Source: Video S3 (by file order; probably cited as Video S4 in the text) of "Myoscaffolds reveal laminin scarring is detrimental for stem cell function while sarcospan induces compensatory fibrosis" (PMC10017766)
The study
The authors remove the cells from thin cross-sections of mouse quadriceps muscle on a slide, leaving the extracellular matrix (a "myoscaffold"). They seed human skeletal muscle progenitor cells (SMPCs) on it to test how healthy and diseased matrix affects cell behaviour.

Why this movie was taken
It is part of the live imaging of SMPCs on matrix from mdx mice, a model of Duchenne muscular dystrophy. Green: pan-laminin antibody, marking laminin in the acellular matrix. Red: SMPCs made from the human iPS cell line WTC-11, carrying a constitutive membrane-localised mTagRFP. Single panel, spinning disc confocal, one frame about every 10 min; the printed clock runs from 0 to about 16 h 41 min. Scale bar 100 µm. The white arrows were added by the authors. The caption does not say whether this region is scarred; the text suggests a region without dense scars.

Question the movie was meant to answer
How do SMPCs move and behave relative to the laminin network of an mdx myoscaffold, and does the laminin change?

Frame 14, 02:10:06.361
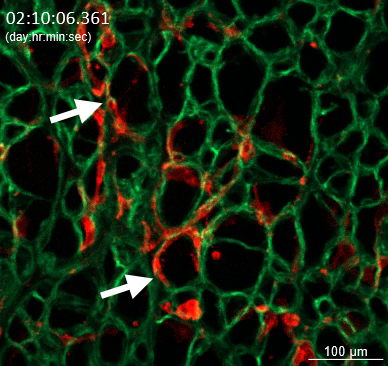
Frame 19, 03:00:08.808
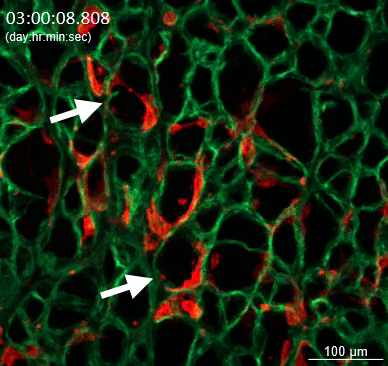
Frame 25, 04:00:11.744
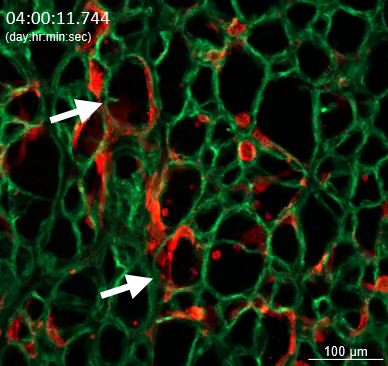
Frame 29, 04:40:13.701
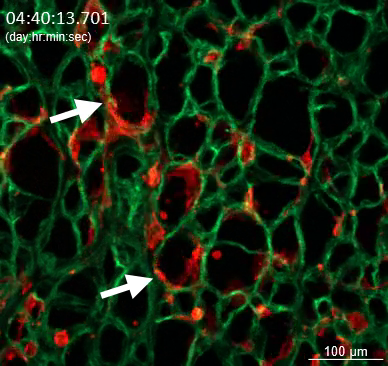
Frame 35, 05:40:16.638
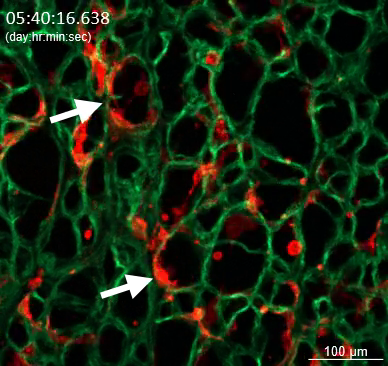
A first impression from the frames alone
SMPC-labelled round bodies sit still in lumens for hours while cells circulate around them. Seen: a small round mTagRFP body, roughly 10 µm across, is absent from the septum-crossed sleeve at clock zero and frame 3, present by frame 6, and then holds almost the same place through frame 66. A similar body settles in the central sleeve by about frame 25. It stays after the resident cell leaves (frame 38) and is still there at frames 43-46. A third lies in the narrow sleeve from about frame 32 to 49, after the membrane lining that sleeve has thinned. The notes do not follow these bodies. Known: migrating or dying cells can shed membrane-bound fragments, and membrane reporters label them. Inference: these are shed pieces, apoptotic bodies or small arrested cells stuck to the slide. If shed, SMPCs are leaving long-lived material inside the niche, which would also contaminate area-based cell counts.

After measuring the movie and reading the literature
Round muscle-cell bodies that linger, origins unclear
On acellular dystrophic muscle matrix, three round bodies labelled by the human muscle progenitors last from about two and a half to eleven hours, but only one stays nearly fixed while cells pass, none is clearly seen being shed, and one looks like a whole cell that rounded up.

First, what could not be tested: there is no nuclear dye, death marker, z-stack, cell-free control or sampling faster than ten minutes. Whether each body is a fragment, a dying cell or a resting cell is therefore inferred from shape and continuity.

Three round bodies are really there, but only one of three fits the description of a still body with cells moving around it. Body A, in the septum-crossed sleeve, is absent in frames 1-3 and complete in frame 4. It lasts almost eleven hours, about 12 µm wide, within 3 µm of one spot in 46 of 57 measured frames; frames where it was badly segmented are missing from that count. Twice it is displaced, once by 16 µm, and returns to within 2.3 µm; once it stretches toward the wall and recovers. A loose anchor would explain this but is not shown. In frames 66-73 it merges with red membrane at the wall, and a strand joined to a moving cell takes its place. Incorporation into that cell is an inference.

Body B, in the central sleeve, is the best candidate for shed material: a knob beside a cell at frames 17-18, separate at 19-20, touching membrane again at 21-24, then alone. It drifts about 7 µm over frames 28-38, so it is not strictly still. Pinch-off is resolved in none of the three.

Body C, in the narrow sleeve, forms when a spread cell gathers and rounds. From frame 47 the lumen fills with a dim sheet and the bright part fades. Re-spreading of the same cell is the likelier reading; another cell covering or clearing it is not excluded. Either way it moves while round and does not stay to frame 49 as a static body.

Size argues both ways. A and C match each other in size and brightness, which fits A being a small cell. Yet all three are smaller than rounded cells in the mdx NS movie, 17-21 µm, which fits fragments or a partial optical section.

Long-lived bodies occur in three of three other movies, but those I accept lie on or beside walls, none in an open lumen. I compare no genotypes.

The paper, in the text and the two figures I opened that show this live imaging, mentions only rounded apoptotic-looking cells in scars. The nearest opened paper, on anchored remains of dying cells, describes bodies of about 2 µm.

Verdict: persistence partly confirmed; shedding plausible for one body, undecided for one, unlikely for one.

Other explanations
1. All three are shed pieces (first reader's main suggestion). For: B; the mdx NS body left behind; all three smaller than rounded cells in mdx NS. Against: C forms from a whole gathering cell; pinch-off resolved in 0 of 3. About 10%.
2. Apoptotic bodies or dying cells. For: round, compact; the paper reports rounded apoptotic-looking cells in scars; small red spots near C at 39-42; C's bright part fades after 47. Against: no break-up of A or C seen, A keeps its red for over 10 h. About 30% for A or B, 25% for C.
3. Migrasomes. Against: 0.5-3 µm versus 9-12 µm here, no beaded fibre seen. Under 5%.
4. Settling from the medium. For: A appears in one 10-min gap; the supplement says cells settle for about 3 h after seeding. Against: cells are already spread at clock 0; a dim cell process lies about 10-15 µm from A's place in frame 3. About 25% as A's origin; compatible with fragment or cell.
5. Out-of-plane part of a larger cell. For: A stretches toward and merges at the wall. Against: isolated and round in most frames. About 15% for A.
6. Artefact (hot pixel, matrix autofluorescence, drift). Against: the bodies appear, move, change shape and vanish; green/red of A, B and C is 0.04-0.05. Some other fixed spots have green/red above 0.5 and may be matrix aggregates. Under 2%.

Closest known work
Nearest opened: PMC12528690 (passages). Apoptotic cells leave anchored membrane that rounds into vesicles later cleared by neighbours. Same: anchored, long-lived, possible uptake. Differs: about 2 µm, about 40 per cell, apoptosis demonstrated. PMC10017766 (source, opened): rounded immobile SMPCs in scars; differs in place and in not following bodies. PMC7617726 (passages opened): migrasomes last hours and may be taken up; 0.5-3 µm, on retraction fibres. Title and abstract only: PMC4490561 (beaded apoptotic protrusions), PMC8523994 (bleb-based myoblast migration), PMC9311603 (C2C12 on decellularized muscle sheets). What is left as new: only the description of three such bodies, 9-12 µm, in SMPC-seeded mdx matrix; no mechanism.

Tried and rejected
The first tracking of A used a wrongly converted start point and is void; redone in a check. The persistent-body detector gave 28 tracks of 12 or more frames here, 7 in WT, 5 in mdx NS, 8 in mdx S, but picks up whole cells on walls, matrix aggregates, edge objects and split tracks, and cell density and stage differ, so no genotype comparison. mdx S sizes are not used: the bar was misread in a check and assumed in a check, and the misread scale also tightened the linking there. The size reference from whole cells in the main movie failed by merging, so the only reference is from mdx NS. B's values after frame 38 are contaminated. Ring occupancy around A (0 to 0.3) shows membrane coming and going but does not prove contact. An earlier draft put C as a re-spreading whole cell at 90%; lowered because cover or uptake by another cell is not excluded and C is smaller than the reference cells.

